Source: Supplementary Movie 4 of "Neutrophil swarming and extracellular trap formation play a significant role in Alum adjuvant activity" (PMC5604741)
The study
The authors inject the antigen ovalbumin (OVA), alone or with aluminium hydroxide (Alum), into the ear pinna of mice, and examine the early cell response at the injection site and its link to later immune responses.

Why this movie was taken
It is part of the description of cell behaviour after OVA/Alum injection, by intravital multiphoton imaging of the intact ear of an anaesthetised LysM-eGFP mouse. GFP (green) marks myelomonocytic cells; neutrophils are the brightest. The paper does not state what the blue, red and grey-white signals are in this movie. In the study, quantum dots could label blood vessels, Sytox Orange labelled accessible DNA, and Alexa-647-labelled protein marked Alum; which were used here is unsure. Single panel. According to the figure legend, injection was 10 min before imaging. The printed clock runs from 0 to about 14 min 49 s over 23 frames, about 40 s apart. Scale bar 50 µm.

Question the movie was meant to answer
How do GFP+ cells move and how are they distributed in the tissue at the OVA/Alum injection site over time?

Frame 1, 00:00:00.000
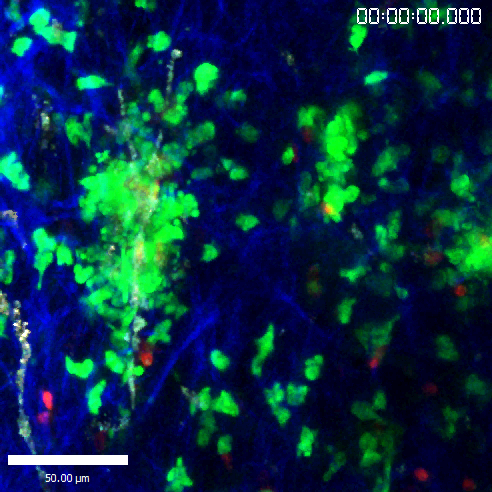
The dermis of the ear is a collagen-rich sheet patrolled by innate immune cells. After needle injury and injection, neutrophils leave the vessels and crawl through the matrix toward damage signals and chemoattractants. In other tissues, neutrophils that reach a focus of damage or cell death release leukotriene B4 and chemokines that draw in more of their kind, a relay called swarming. The experiment asks whether, and how, LysM-GFP+ cells move and gather around an OVA/Alum deposit.

The response is already under way at clock zero. GFP+ cells are packed into one aggregate roughly 45 by 70 µm, in which individual outlines are largely lost, with a smaller column of cells nearby and a third focus at the tissue edge in view. Between them lie many separate cells, some rounded and others elongated or irregular, as crawling leukocytes often are. The brightest are probably neutrophils; dimmer ones may be monocytes or macrophages, or simply lie deeper. If the stated 10 minutes is right, this is fast clustering.

The fibrous meshwork is probably collagen. Granular strands run through the large aggregate and could be hairs or Alum; compact, cell-sized bodies, a few touching GFP+ cells, could be dead cells with exposed DNA. One frame cannot show whether the clusters are growing.

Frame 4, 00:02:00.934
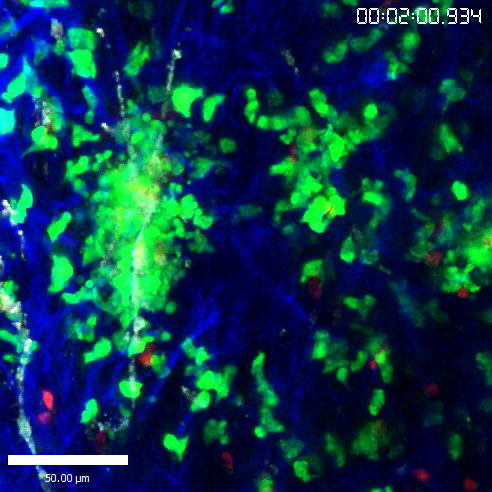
GFP+ cells start a new gathering at a granular clump beside the large aggregate, while others crawl quickly through a stationary scaffold. The clump was almost bare at clock zero. A faint signal like that of the possible dead cells builds within it, and a GFP+ cell trailing a thin tail then crawls in; by two minutes GFP+ cover around the clump has roughly tripled. In mice, pioneer neutrophils take up a DNA dye and expel their contents before swarming begins (PMC8298094), so a dying cell may be seeding this site, although a small depth shift could also reveal the signal.

Fibres, strands and most compact bodies hold position. A bright cell above the large aggregate shifts about 12 µm and changes outline, a speed typical of neutrophils in other tissues.

The smaller column opens from a narrow stack into a branched group nearly twice as wide, with brighter cells massing around the small body at its base. GFP+ area there nearly doubles, which favours recruitment, though spreading or changes in depth could contribute. Such bodies do not always attract: one near the left-hand strand remains without GFP+ cells in contact.

The large aggregate persists without clear net growth, though its margin rearranges.

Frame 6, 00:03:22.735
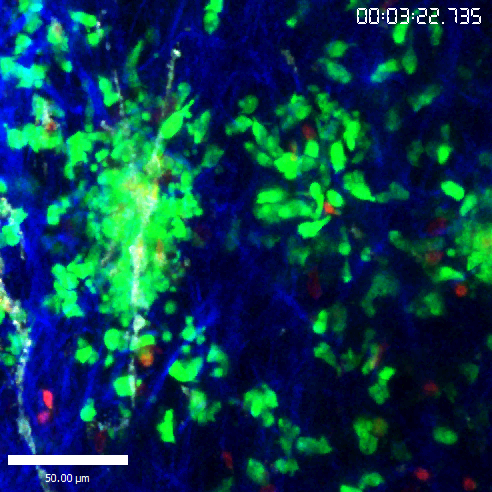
The gathering at the granular clump strengthens while the smaller cluster loosens into separate moving cells. At the clump, GFP+ cells pile against its sides and the signal of the possible dead cell within it about doubles. Recruitment is therefore still building there, as expected if early arrivals call in others.

In the smaller cluster, the tight mass around the body at its base resolves into elongated cells, several with tapered ends, arranged around that body, which stays in place. In the cluster's upper part, a second body partly hidden by GFP+ cells is uncovered as they shift, so its clearer signal need not mean a new death. A GFP+ cell touching a body below the cluster has also gone, probably moved away, within about 80 seconds. If these bodies are dying cells, contact with them is brief and does not reliably hold cells.

Meanwhile, the bright cell above the large aggregate reaches its upper margin, travelling about 10 µm and trailing a thin process, as crawling neutrophils do. Several GFP+ cells also gather beside the aggregate's lower left flank. The dense core persists without clear expansion, so arrivals may be balanced by departures or movement in depth.

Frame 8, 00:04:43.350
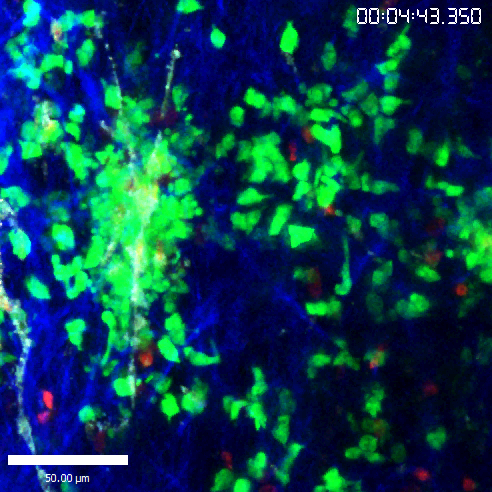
GFP+ cells keep feeding into the large aggregate and the granular clump beside it, while the smaller cluster reshuffles. The bright cell at the aggregate's upper margin slides about 11 µm along the granular strand and loses its outline among the packed cells, the first entry clearly followed here. Small GFP+ droplets remain where its tail passed, possibly membrane shed by the retracting rear or debris from another cell. Cells also join the lower left flank, and the packed area rises by roughly a seventh, so arrivals probably exceed departures now. Around the granular clump, cells cover most of the border and begin to overlap the possible dead cell within it.

The earlier loosening of the smaller cluster was not dispersal. Cells left of its upper bodies press together into a patch, while those bodies become more exposed and cells near the base spread apart. The new packing is not centred on the base body, which suggests that cell-to-cell cues or tissue structure matter as well as possible dead cells.

Below this cluster, a dumbbell-shaped cell shifts its bulk into its far end, leaving a process roughly 20 µm long. It is probably squeezing through a narrow matrix gap. Its direction, away from the cluster, shows that traffic is not purely inward.

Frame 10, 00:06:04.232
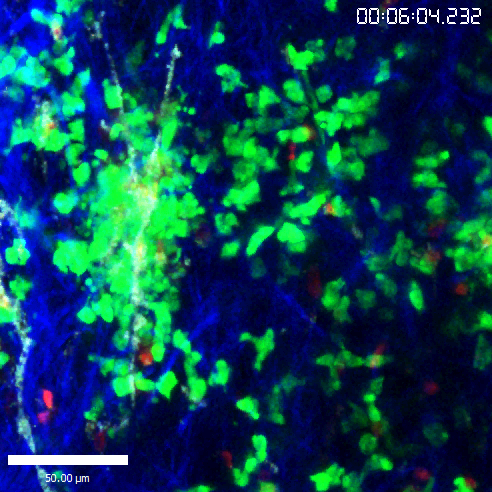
The smaller cluster is reorganising along a linear tissue structure rather than closing in on one point. As GFP+ cells shift aside, a faint straight track about 40 µm long becomes visible between them, in line with the strand fragment above and roughly toward the base body; cells now flank both sides. It could be a hair, a small vessel or a matrix channel guiding migration, or partly a stretched cell process. The compact patch to its left loosens again, so that packing was transient.

GFP+ cells also fill the tissue between this cluster and the large aggregate, where their cover rises by about half in 80 seconds. The cluster itself does not empty, so new cells are probably entering this space.

Contacts with possible dead cells also turn over. A GFP+ cell settles against the upper body and stays about 40 seconds, and cells now press both sides of the base body, while the one nearest the dumbbell-shaped cell loses its contact. That cell retracts its process, probably completing its squeeze.

On the large aggregate's lower left flank, separate cells merge into a clump continuous with its margin. This favours local growth by joining, though the core looks unchanged.

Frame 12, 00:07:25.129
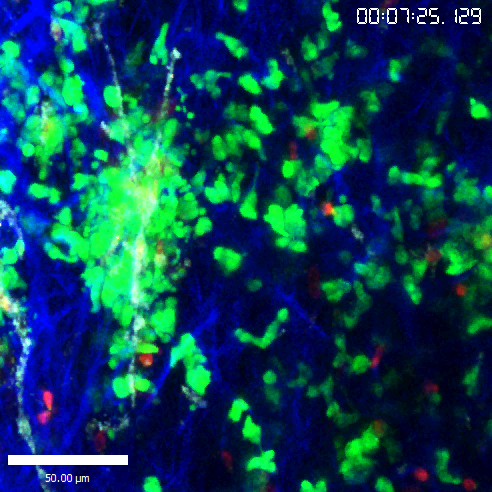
The GFP+ cells in the smaller cluster are regrouping into separate clumps, which weakens the idea that they simply line up along the track. Cells to its right first form a loose rosette, then within 80 seconds a compact patch about 25 µm long, beside the upper body and over the track's lower part. The exposed upper track stays in place as cells change around it, favouring a fixed structure over a stretched process.

Near the base, the elongated cells leave the possible dead cell and pack into a clump about 20 µm away; a neighbour touches that body again. Together with a new clump toward the lower tissue edge, this suggests short-lived local attraction or adhesion, perhaps through released chemoattractants such as LTB4, though shared matrix gaps could also crowd cells.

The granular clump beside the large aggregate behaves differently: GFP+ cells close around it into a rounded mass instead of turning over. On the aggregate's lower left flank, cells fill the gaps and push the packed margin outward by several micrometres, consistent with local growth, while the core persists.

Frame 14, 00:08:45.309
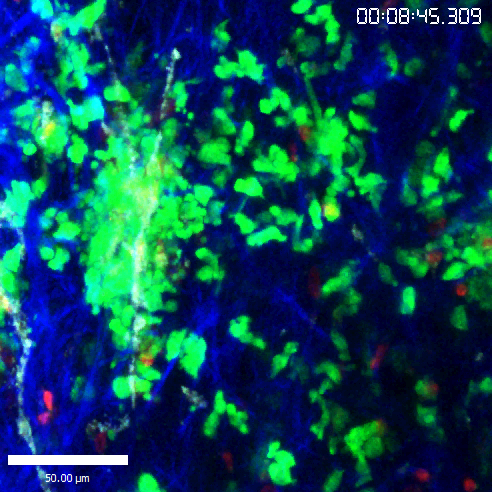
The clumps are turning over within about a minute, so GFP+ cells appear to sample each other rather than settle. Near the base of the smaller cluster, the clump that had just packed opens into separate elongated cells, while a new clump builds beside the middle possible dead cell, where a single rounded cell had stood. The compact patch over the track persists and becomes denser, and cells string down from it toward the base body. Short-lived chemoattractant release that cells soon stop sensing, as in neutrophil swarms elsewhere, could explain this, though crowding could too.

The base body now coincides with a GFP+ cell for at least 40 seconds. That cell may be engulfing it, but simple overlap in depth would look the same.

At the large aggregate, the outer cells on the left detach, but the newly filled lower left margin largely holds. Others pack onto the flank facing the smaller cluster and move that edge out by several micrometres. Gains and losses nearly cancel over this interval, so the edge exchanges cells around a stable core. The rounded mass around the granular clump does not loosen.

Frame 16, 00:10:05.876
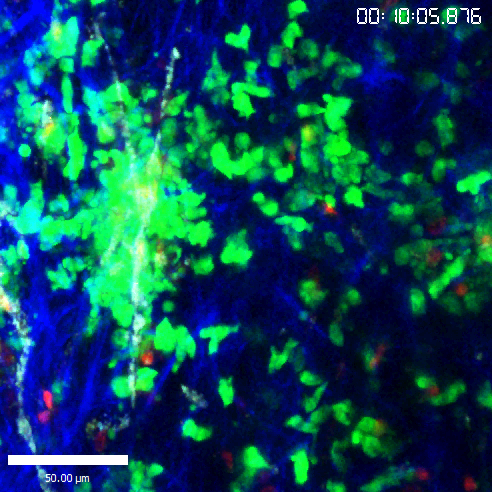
GFP+ cells keep trading places around bodies that stay put, and one of those exchanges argues against the engulfment I raised earlier. The base body, which had overlapped a GFP+ cell, is largely uncovered at the same spot with only a small cell touching its upper side. The overlapping cell probably moved off or changed depth without carrying the body away. Meanwhile the upper body becomes overlapped by GFP+ signal.

The clump beside the middle body breaks into elongated cells, several of which regroup into a crescent away from it. The compact patch over the track also loosens, then its cells re-form as a column. The upper track is no longer distinct, so I am less sure it is a fixed structure, although a small depth shift or covering cells could hide it.

At the large aggregate, cells bridge its left flank to the neighbouring group as its lower left margin thins. The core persists, so its edge is redistributing cells without clear net growth.

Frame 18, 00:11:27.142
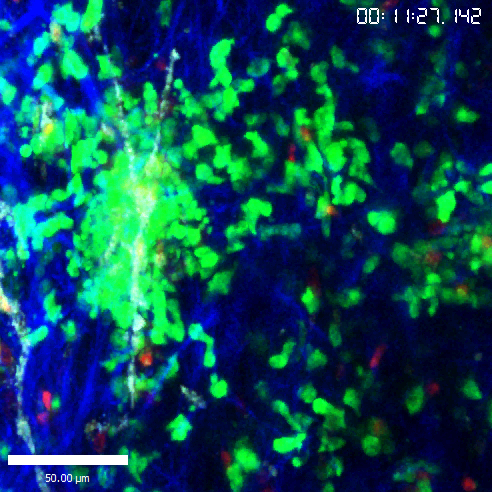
Cells are joining the large aggregate while the groups around possible dead cells keep exchanging members. A bright clump beside the lower strand stretches toward the aggregate over about 80 seconds, and its elongated cells become continuous with the lower right margin; the cells that bridged the left flank now leave a narrow gap, while the margin just below fills out. The densely packed area increases even as the bridge retracts, so these gains probably outweigh losses. They may be chemoattractant-driven, although earlier edge gains have partly reversed.

In the smaller cluster, the column opens and a thin track reappears between GFP+ cells, running from the upper body toward the base body. Its return along a similar line restores some support for a fixed structure guiding cells, though a gap between cells could look similar. The upper body is exposed again as the base body regains overlap, so coverage is reversible. The crescent breaks up too. Of two bodies below this cluster, one loses its GFP+ neighbour while the other keeps a cell at its lower side, so such bodies hold cells unevenly.

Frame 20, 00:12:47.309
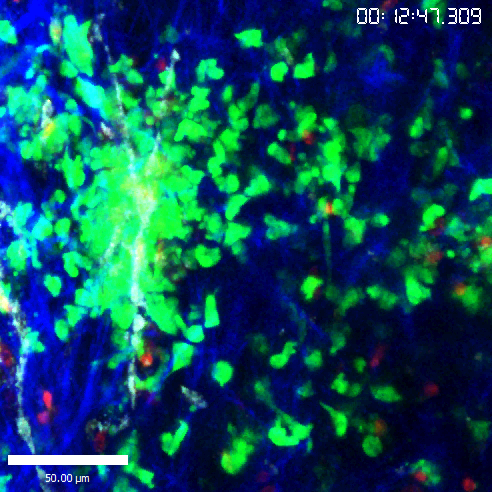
GFP+ cells appear to be using the linear path through the smaller cluster. From the base body, a thin, dim GFP+ process lengthens away from the cluster, from about 10 to 25 µm, mostly within the first 40 seconds, roughly continuing the line of the track. That pace is within the range of fast neutrophil crawling. The process is probably a cell extension squeezed into a matrix channel or drawn out along a fibre or vessel, although a deeper process coming into focus could look similar. The track itself is covered again as its flanking cells pack into a column.

GFP+ signal still overlaps the base body, with cells on both sides, while the body stays put. This longer contact keeps engulfment possible but does not show it. The upper body is briefly exposed beneath an arch of cells, then touched again.

The large aggregate keeps its core. Cells spread across its lower right margin while the clump on its left flank breaks into separate cells, so exchange at the edge still gives no clear net growth.

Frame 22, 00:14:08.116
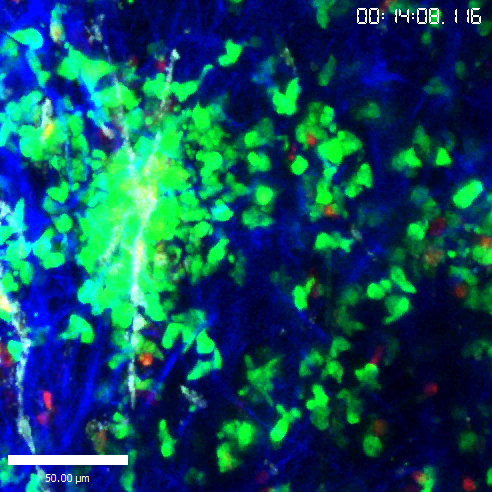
GFP+ cells are drawing in around the large aggregate from the side facing the smaller cluster, leaving a clearer gap between the two groups. Cells first outline an open pocket there, then within about 40 seconds pack against the right flank, while a loose row remains just outside. Above, a cell stretches toward the right-hand strand, trailing a thin process. This fits attraction toward the aggregate, but cells at the lower right margin peel away, so there is no clear net growth over this interval.

A second granular clump, below the aggregate, now receives cells. GFP+ cells crawl up to its side and one touches it, so late arrivals can reach a deposit that had stayed nearly bare.

Traffic also reaches the smaller cluster: two bright cells above it come together and move about 12 µm toward it. Cells arch over the upper body and then crowd it, while the base body becomes more exposed.

The thin process I read as a cell extension loses its link to the base body, but its far end reaches some 20 µm farther along the same straight line as its near end withdraws. A slender cell squeezing through a channel would do this; so would a slow depth shift revealing successive stretches of a tilted hair or vessel.

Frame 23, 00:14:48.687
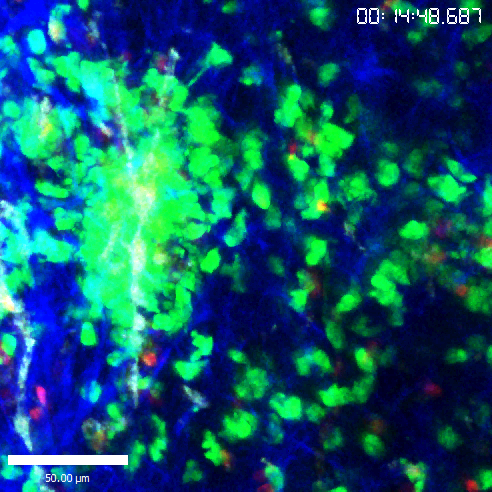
GFP+ cells remain packed against the large aggregate's right flank, and some join its upper and lower right margins, where cells form a hook continuous with the edge while two others stay outside. Much of the apparent filling since the previous frame may not be recruitment: collagen beside the aggregate brightens and the field becomes more crowded with GFP+ signal in a single step, as a depth shift would produce. Local attraction is still plausible, but this frame alone is weak evidence for a sudden gain.

Above, the process I described as trailing from a cell near the right-hand strand now joins a bright cell outside, about 13 µm away. That body shifts roughly 5 µm inward, so the process could instead be its leading extension.

In the smaller cluster, a bright cell arrives at the top and GFP+ signal overlaps the base body again. The body moves about 4 µm, but the granular fragment beside it shifts by a similar amount in much the same direction, so the tissue has slipped there and no cell need be carrying it.

Over 15 minutes, the large aggregate endures as a dense core that gains cells at a mobile edge, the granular clump beside it acquires a lasting rounded cover of GFP+ cells, and the smaller groups repeatedly assemble and loosen.

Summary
Neutrophils entering damaged dermis crawl through collagen toward chemoattractants. In injured mouse tissue, early arrivals release signals such as LTB4 that draw in more neutrophils and promote clustering (PMC9038224). This movie shows GFP+ cells, probably mostly neutrophils, already clustered at clock zero and crawling several micrometres per minute through a largely stationary scaffold.

The clearest new gathering forms at a granular clump beside the large aggregate. GFP+ cells cover little of its surroundings at 0:00, about two thirds by 3:22 and nearly all by 14:08, as a signal like that of the possible dead cells builds within it.

Between 2 and 13 min, the smaller cluster repeatedly opened, packed into clumps and loosened, often within 40 to 80 seconds. Cells touched and left the possible dead cells there, which mostly stayed in place.

The large aggregate kept a dense core while its edge exchanged cells. Single intervals often showed little net change, but together they add up: its packed area roughly doubles, from about 2,000 to 4,000 µm², between 0:00 and 14:08, through gains at its flanks that partly reversed. Separate GFP+ cells do not brighten steadily, which supports real growth, but nearby collagen does brighten, so drift in depth may exaggerate it. The further jump at 14:48 is unreliable because much of the field brightens at once.

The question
The movie answers this partly. GFP+ cells are unevenly distributed, with a dense persistent aggregate around granular strands, smaller changing groups and many single cells (0:00, 4:43, 14:08). Their cover of the field increases, including between the two main groups (4:43 to 6:04). They move quickly but not uniformly inward: one cell enters the aggregate by 4:43 while another heads away from the smaller cluster, and the clumps keep turning over (7:25 to 11:27). Some foci last and others do not.

The movie cannot show whether Alum causes this, because it has no OVA-only comparison, the strands and granules are unidentified and needle injury also attracts neutrophils. Unseen depth movement and 40-second sampling limit individual tracking.

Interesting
First, the foci diverge. The large aggregate fills out while the focus at the tissue edge in view, compact at 0:00, is loose by 11:27, with its brightly GFP+ area about halved. Stronger sites may draw cells from weaker ones, although this focus is cut off by the edge of the view. Confidence is moderate for the divergence, low for competition. Test by tracking cells in larger volumes with LTB4 receptor blocked.

Second, granular clumps differ in timing. The one beside the large aggregate gathers cells from the first two minutes, as the possible dead cell appears; another below the aggregate stays nearly bare until cells reach its side after about 12 min. In mice, dye uptake by pioneer neutrophils and expulsion of their contents precede swarming (PMC8298094), so a local death may start the gathering. If these clumps are Alum, deposits may also differ in antigen or size. Confidence is high for the gathering, moderate for the new signal, low for its cause. Test with labelled Alum, a death reporter and inert particles.

Third, possible dead cells in the smaller cluster are touched repeatedly but most persist, so neutrophils may inspect them without rapid clearance. Confidence is moderate for persistence, low for cell identity. Test with death and phagosome reporters in fast volumetric imaging.

